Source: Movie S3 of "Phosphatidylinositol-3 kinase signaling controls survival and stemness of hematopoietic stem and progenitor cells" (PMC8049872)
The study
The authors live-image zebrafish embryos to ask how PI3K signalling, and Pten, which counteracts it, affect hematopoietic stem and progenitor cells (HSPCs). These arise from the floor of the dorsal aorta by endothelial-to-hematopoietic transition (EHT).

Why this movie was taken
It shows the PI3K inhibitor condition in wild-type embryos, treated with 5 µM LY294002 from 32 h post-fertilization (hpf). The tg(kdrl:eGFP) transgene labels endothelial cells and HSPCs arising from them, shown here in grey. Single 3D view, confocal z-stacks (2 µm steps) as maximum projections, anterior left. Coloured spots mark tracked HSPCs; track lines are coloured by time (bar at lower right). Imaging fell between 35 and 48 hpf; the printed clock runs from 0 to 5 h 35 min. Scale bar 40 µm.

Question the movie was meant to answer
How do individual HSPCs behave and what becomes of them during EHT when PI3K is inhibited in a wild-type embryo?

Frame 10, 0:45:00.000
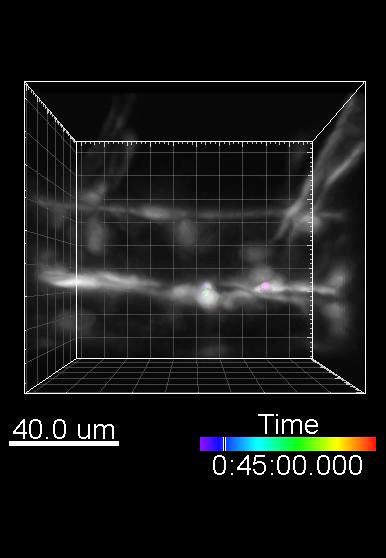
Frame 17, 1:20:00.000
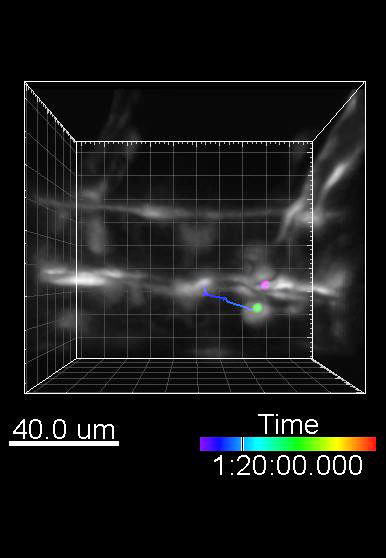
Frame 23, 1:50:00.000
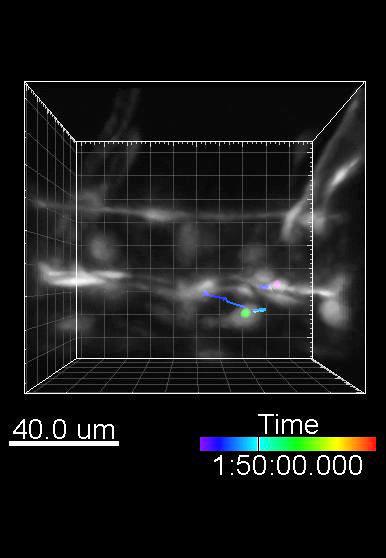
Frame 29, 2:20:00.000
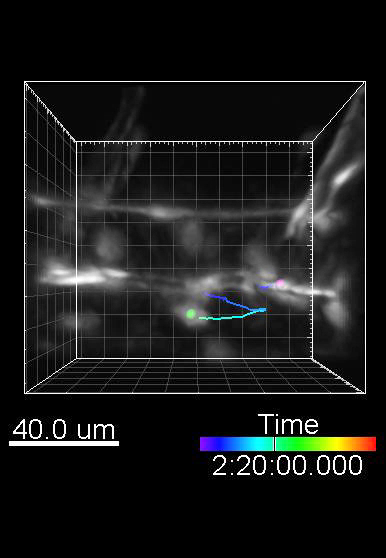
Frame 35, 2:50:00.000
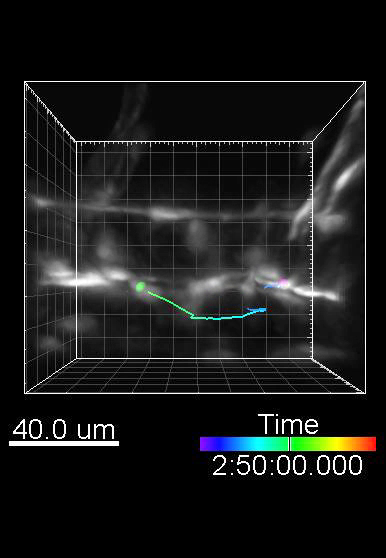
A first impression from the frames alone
Two exit shapes in one aorta, followed by opposite fates. Frames: the anterior cell becomes a compact sphere on a neck (0:25-0:45), stretches into a comma with a foot in the floor, and separates by about 1:05. It then stays intact. The posterior cell appears to leave as a long, curved, hinged process lasting about an hour, never becomes a smooth sphere, and breaks up. Inference: emerging cells may use distinct modes, perhaps differing in polarity or junction release, and the non-rounding mode may be more vulnerable when PI3K is low. Alternatively, the odd shape is already the start of death.

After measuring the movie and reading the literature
Two exit shapes, two fates: unproven pairing
In a drug-treated zebrafish embryo one emerging blood stem cell rounds up and leaves the artery floor while a nearby strand, visible for about four hours, breaks into pieces without being seen to leave; one cell of each kind cannot link shape to fate.

What cannot be settled comes first. Linking exit shape to fate needs many cells scored with and without inhibitor, and membrane, nuclear, junction and polarity markers. None of these exists here: this movie gives one cell of each kind.

Blood stem cells leave the aortic floor by bending out and letting go. The anterior event is real and ordinary. A bulb forms at 0:20-0:45, draws out into a comma with a foot in the floor, and is a free round cell by 1:05-1:15. This is judged by eye; segmentation failed during exit.

The posterior event is real, but not as described. A curved strand hangs below the floor, beads at about 4:10 and is in several pieces by 4:25-4:35. Brightness there rises from about 80 to 141 while the aortic roof stays flat. A blob counter sees more pieces than before only from frame 54. The strand does not last one hour: a lower strand is detected in 50 of 50 frames before beading, against 0-10 of 50 in distant floor columns, though up to 23 of 50 right beside it. The tracking spot stays on the upper strand and drops to the tip only at 4:10. No posterior cell is seen to leave. The gap between strand and floor is shallow, so whether they are one cell is open; the authors label the strand an HSPC.

The survivor is also less certain than it looks. Figure 3 gives the free cell and the later anterior cell different arrowhead colours, which the legend says mean separate events, whereas the movie joins them in one track.

Other movies give little support. In Movie S1 a round cell survived and a crescent-shaped cell fragmented inside the wall, with no hanging strand. Movie S2 has no tracked death, and an irregular hanging form there became compact without breaking up.

The source figure already shows the released cell, the strand and the fragments, and the text counts 6 deaths and 9 escapes; exit shape is not discussed. Two emergence types were later published, crescent and round-to-ovoid; a thin strand matches neither. Without blood flow, emerging cells can burst.

My best reading is one normal exit beside one failed one (inference, about 65%). Cause and mechanism are untested. The strand's long presence argues against it being merely early death, but a separate vulnerable exit mode has no real support here.

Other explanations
1. Two true exit modes, the non-rounding one more vulnerable at low PI3K (about 8%). For: two EHT types with different polarity exist (PMC11136496); Movie S1 agrees loosely in direction (1 death). Against: one death here, and that cell is not seen to exit; neither published type (crescent, or round-to-ovoid) is a thin hanging strand; a cell in a floor of ovoid cells bursts in no-flow embryos (PMC6105311); the Movie S2 form does not fragment.

2. The strand is not part of the marked floor cell but a neighbouring endothelial or vein-roof process or a second HSPC, and the marker was reassigned when debris appeared (about 20%). For: a lower peak in 50 of 50 frames and a marker that jumps at frame 51. Against: the authors label it as an HSPC; the gap is shallow; a tracker may follow the cell body before the tip.

3. The odd shape is already early death (about 7%). For: beads follow the hanging phase directly, and the freely hanging, extending shape is clearest only in the last 50 min. Against: a lower strand is there for about 4 h, while fragmentation takes minutes.

4. Focus, gain or display artefact: rejected for the fragmentation, as the roof reference is flat; out-of-focus blur could still hide a connection.

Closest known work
Nearest: PMC8049872 (source, opened): same embryo, same strand and fragments, deaths and escapes counted. Left as new: only the note that the strand is present for about 4 h before fragmenting (1 cell), and the unproven shape-fate link.

PMC11136496 (eLife 2024, passages opened): two emergence types in the aortic floor, crescent polarized and round-to-ovoid non-polarized, about 2:1, with differing junction recycling. Same: distinct exit modes differing in polarity and junctions. Different: no PI3K inhibition, no thin hanging strand, and no survival difference in the passages I read.

PMC6105311 (eLife 2018, passages opened): altered emergence without blood flow, with two released cells bursting in 1 of 3 sequences, and fragmentation with a myosin light chain mutant; suggests emergence mechanics affects survival. Same: abnormal emergence then death. Different perturbation.

Kissa and Herbomel 2010 (abortive EHT in runx1 knockdown) is cited in these papers; not opened.

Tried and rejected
Automatic segmentation of the anterior cell during exit merged with the floor, so no roundness is claimed. A first tip-depth measurement failed because the axis line and overlays joined the mask; redone with overlays filled in. Transfer of brightness from the upper to the lower strand as proof that they are one cell: the lower strip rose, but the upper was noisy (107-181) and partly hidden by the track, and the sum rose from 86 to 113, so dropped. Blob counting as a timer of beading: not above baseline until frame 54, so onset at 51 rests on the eye and on brightness at 52. Reading Movie S1 as a repeat of the strand: rejected on close view, the dying cell is a crescent in the wall. Global focus or gain change: rejected. Literature searches found no published exit-shape to survival link under PI3K inhibition.

